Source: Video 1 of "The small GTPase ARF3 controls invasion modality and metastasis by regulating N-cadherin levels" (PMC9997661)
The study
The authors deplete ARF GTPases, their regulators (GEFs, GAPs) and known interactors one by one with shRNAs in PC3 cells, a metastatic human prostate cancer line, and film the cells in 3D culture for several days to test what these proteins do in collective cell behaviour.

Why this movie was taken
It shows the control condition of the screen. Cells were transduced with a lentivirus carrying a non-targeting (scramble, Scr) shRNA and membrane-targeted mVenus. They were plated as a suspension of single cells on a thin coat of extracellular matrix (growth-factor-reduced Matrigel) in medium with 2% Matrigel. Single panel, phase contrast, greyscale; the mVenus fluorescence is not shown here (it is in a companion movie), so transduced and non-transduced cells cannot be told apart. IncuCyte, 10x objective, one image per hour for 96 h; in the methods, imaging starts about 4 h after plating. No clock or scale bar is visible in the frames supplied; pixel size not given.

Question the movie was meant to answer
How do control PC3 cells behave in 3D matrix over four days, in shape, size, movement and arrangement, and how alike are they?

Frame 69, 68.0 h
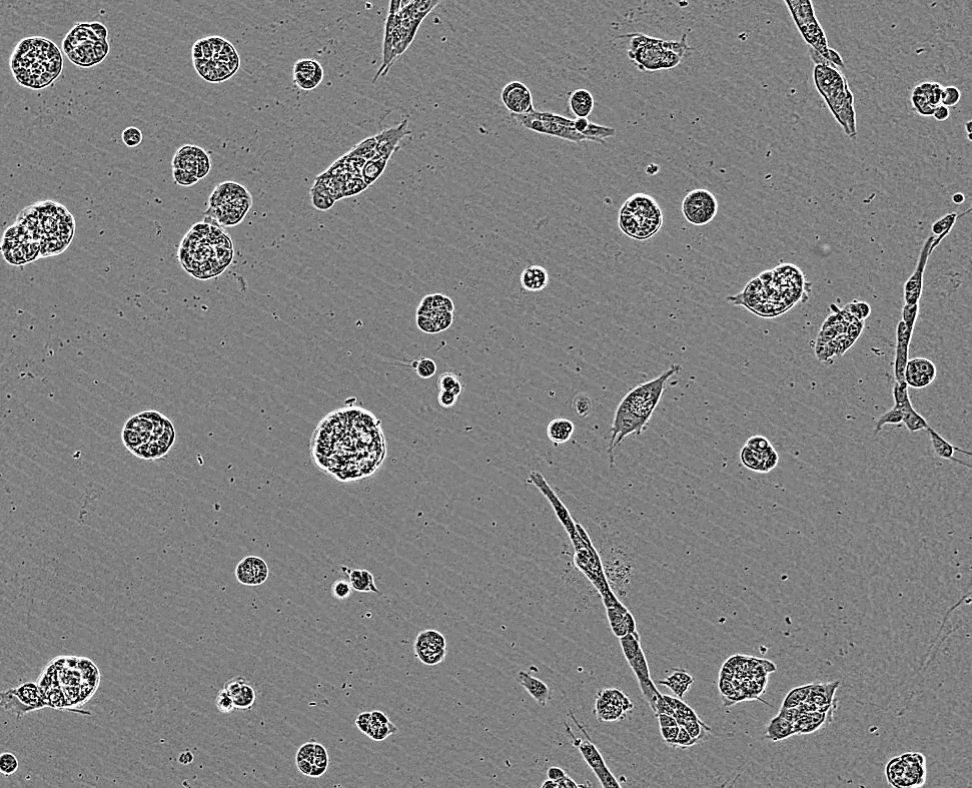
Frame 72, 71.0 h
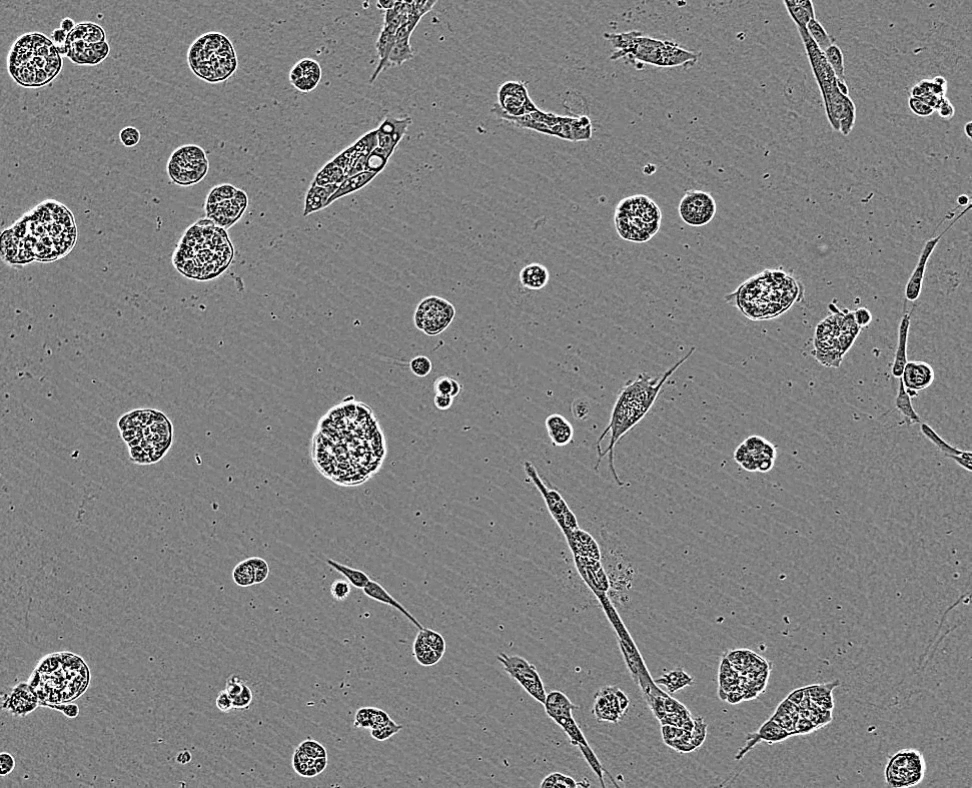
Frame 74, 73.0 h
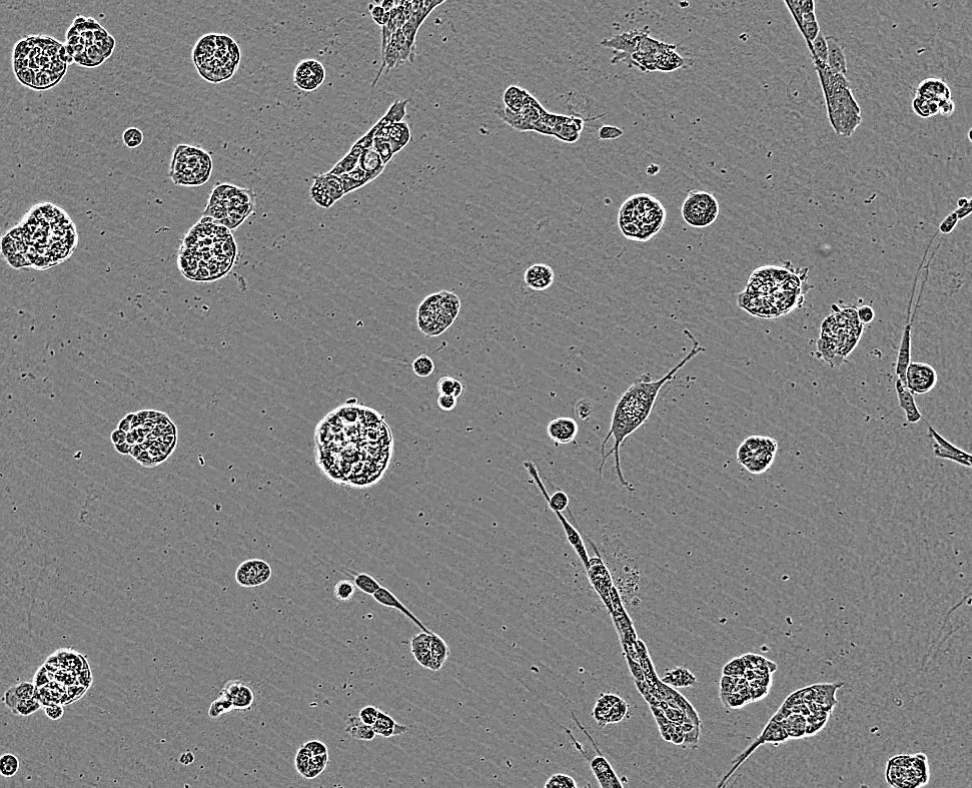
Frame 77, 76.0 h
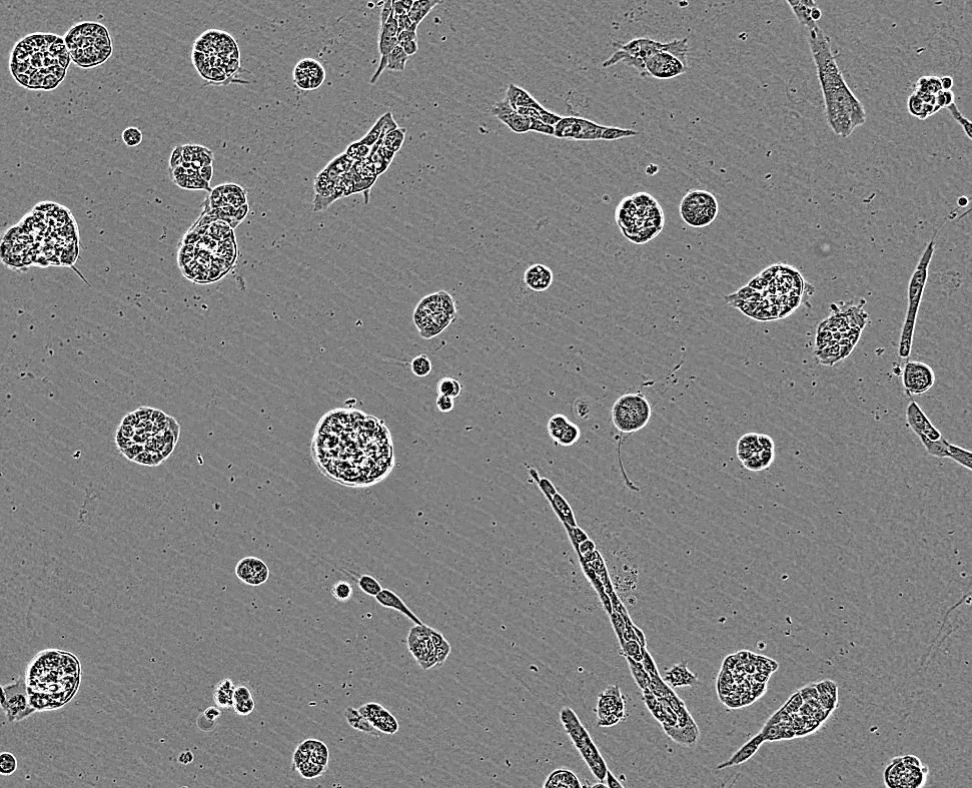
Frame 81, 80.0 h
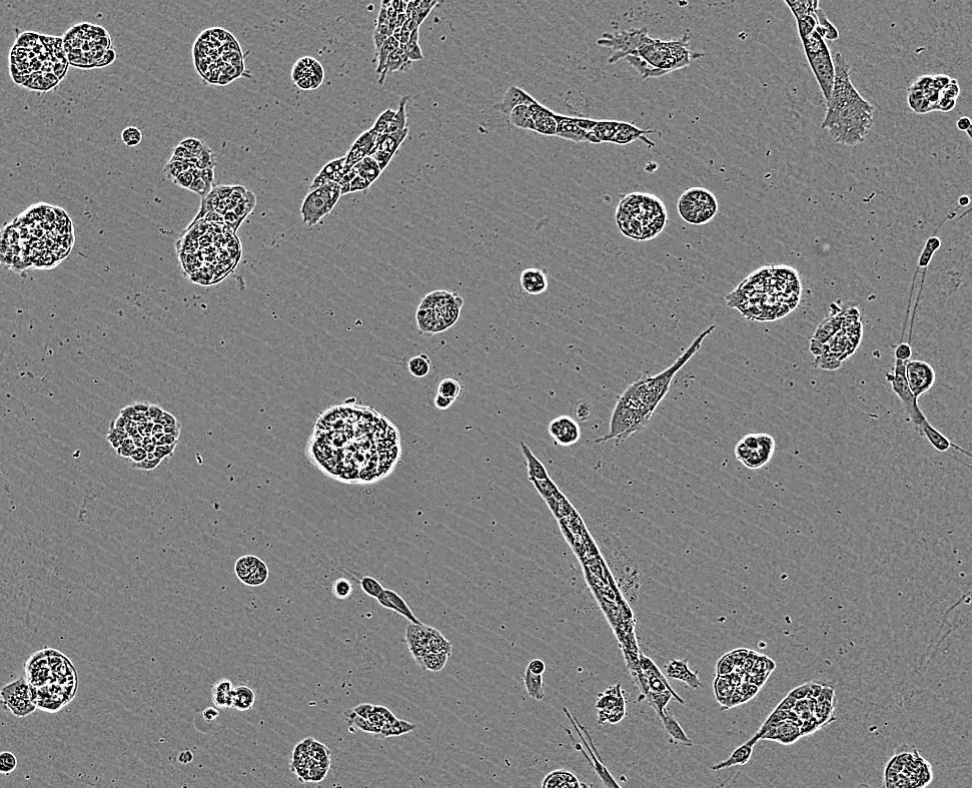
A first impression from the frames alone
Late transition from smooth sphere to flat polygonal sheet in groups that had been round for days. Seen: the left group is smooth from about 43 to 68 h, lobed at 70-73 h, mulberry-like by 80 h, and from about 86 h a widening sheet of distinct polygonal cells with flat spiked margins. Individual boundaries become visible as its halo weakens, which suggests real flattening. Other separate groups become angular or spiked in the same late period, although the large central mass does not flatten. Inference: the groups may wet the surface as matrix adhesion overtakes cohesion and cortical tension. Gel thinning, secreted matrix, serum factors or a size threshold could trigger it. Similar timing in groups of different size favours a shared clock or matrix change over size alone.

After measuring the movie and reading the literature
Some round cancer-cell groups flatten into sheets late
In one field of control prostate cancer cells, 2 of 22 groups still round at 59 hours opened on their own into flat spiky sheets while others stayed round, a change the source paper already pictures, names and counts.

Two limits come first. Height was not measured, so flattening is inferred from outline, halo and fluorescence. And this is one field: the companion movie shows the same cells.

The event is real for the left group. It is a smooth ball until about frame 70, then lobed, then a sheet of distinct cells with a spiked margin. Its area growth rises from 1.6 to 4.0% per hour at frame 68 and its halo fades from frame 67. Total Venus predicts a 1.64-fold area gain at constant shape; the gain is 3.35-fold. Steady background sharpness and other groups that keep their halo make a focus shift very unlikely. A second, smaller group, b312, shows the same area and halo breaks, but its Venus is too weak for the growth test.

The wider claim shrinks when counted. Of 22 compact groups that were round at frame 60, 12 lost halo lastingly by frame 91, 6 did not and 4 crossed too late to judge. Only LEFT and b312 became isolated polygonal sheets. Nine of the 12 touch another group or spindle by the end, against one of the 6 that did not change. Contact may help spreading, follow from it, or simply hide the halo; this movie cannot say which.

On timing, the 12 onsets span frames 65-91, but 8 fall within 65-79. A strict common clock is unlikely because some groups never change and one was spiked by 48. A slow field-wide change that raises the odds stays possible, and choosing groups round at frame 60 limits the test. Size does not predict onset (Spearman 0.14, p 0.66, n 12), although the sample is small. Adhesion overtaking cohesion is untested.

The paper already has the phenomenon. Figure 1E row b is this same group at four times. Figure 1H row c classes another group Round at 48-72 h and Spread at 84-96 h. Figure 2B plots Spread rising in controls in the second half, and further control acini appear in Figures 3, 5, 7 and S4. Traject3d, from the same assay, reports state changes at different times and rates in neighbouring spheroids. Wetting of spheroids into sheets is known in breast cells.

What remains is small: break-point timing in two groups. Onset times across many control wells with confocal height would decide whether it matters.

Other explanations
1) Focus shift, 0.03: sharpness steady, non-changers keep their halo, and focus alone cannot give x3.35 area. A height z-stack, the decisive test, cannot be run.
2) Growth alone, 0.03 for LEFT: Venus predicts x1.64. Assumes stable expression per cell; not testable in b312.
3) Shared trigger (gel, medium or time): strict clock 0.1, slow change that raises the odds 0.45. For: 8 of 12 onsets fall within frames 65-79, and LEFT and b312 are within 2-6 h of each other on every measure despite a twofold size difference. Against: the 12 span 26 h, 6 of 22 do not change, and the share of low-halo compact objects rises without a step, 0.02 at frame 40 to 0.28 at 94. Round-at-60 selection limits this test; no conditioned-gel test is possible.
4) Size threshold, 0.05: no size relation found, but n is small.
5) Contact with neighbours: goes against my first "one by one" reading. By-eye contact by the end: 9 of 12 changers, 1 of 6 non-changers (Fisher two-sided p about 0.04, worked by hand from a check, post hoc). Spreading itself causes contact, and contact removes halo, so direction is open; at (228,198) a fringe is visible at frame 66 before fusion. Not needed for LEFT, b312 or b370. 0.4 as contributor elsewhere.
6) Stable cell differences (adhesion, epithelial state): 0.4, untested.

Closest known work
Nearest: PMC9997661 (source, opened): same group pictured, same class change counted. 
PMC9463449 (Traject3d, opened): same cells and assay; most objects start round, move between states at different times and rates, and near non-contacting spheroids differ. No height or wetting in the passages read. 
PMC7955138 (opened): PC3 acini variably round, locally spread or spindle; chains come from spherical aggregates. 
PMC12442610 (opened): spheroid-to-monolayer wetting in breast cells, with late spreading on laminin-rich matrix; preformed spheroids. 
PMC11696905, PMC11908352 (abstract in search only): spheroid spreading or wetting. 
Left as new: only the break-point timing in two groups.

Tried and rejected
My first title, that groups flatten "one by one", is dropped: contact tracks with change and 8 of 12 onsets cluster in 14 h. My earlier size range (1100-3200 px) is replaced by 1295-4169 px at threshold onset. m433, called partly changed by eye earlier, does not pass the halo test (94 to 90). (87,42) fails it although by eye it fuses and flattens, so the test misses cases; (698,201) passes but stays smooth-edged, so halo loss is not the same as sheet formation. Four crossings at 93-96 set aside; (447,391) is a pair or trio of cells, not a sphere. The central mass has some excess area (x1.23) and late spikes but keeps its halo. Also against a clean contrast: top212 and r780 have partial excess (x1.40, x1.30). r635's Venus track ends at frame 78. Breakpoint F values treat hourly points as independent. A check returned nothing and was rerun as a check.

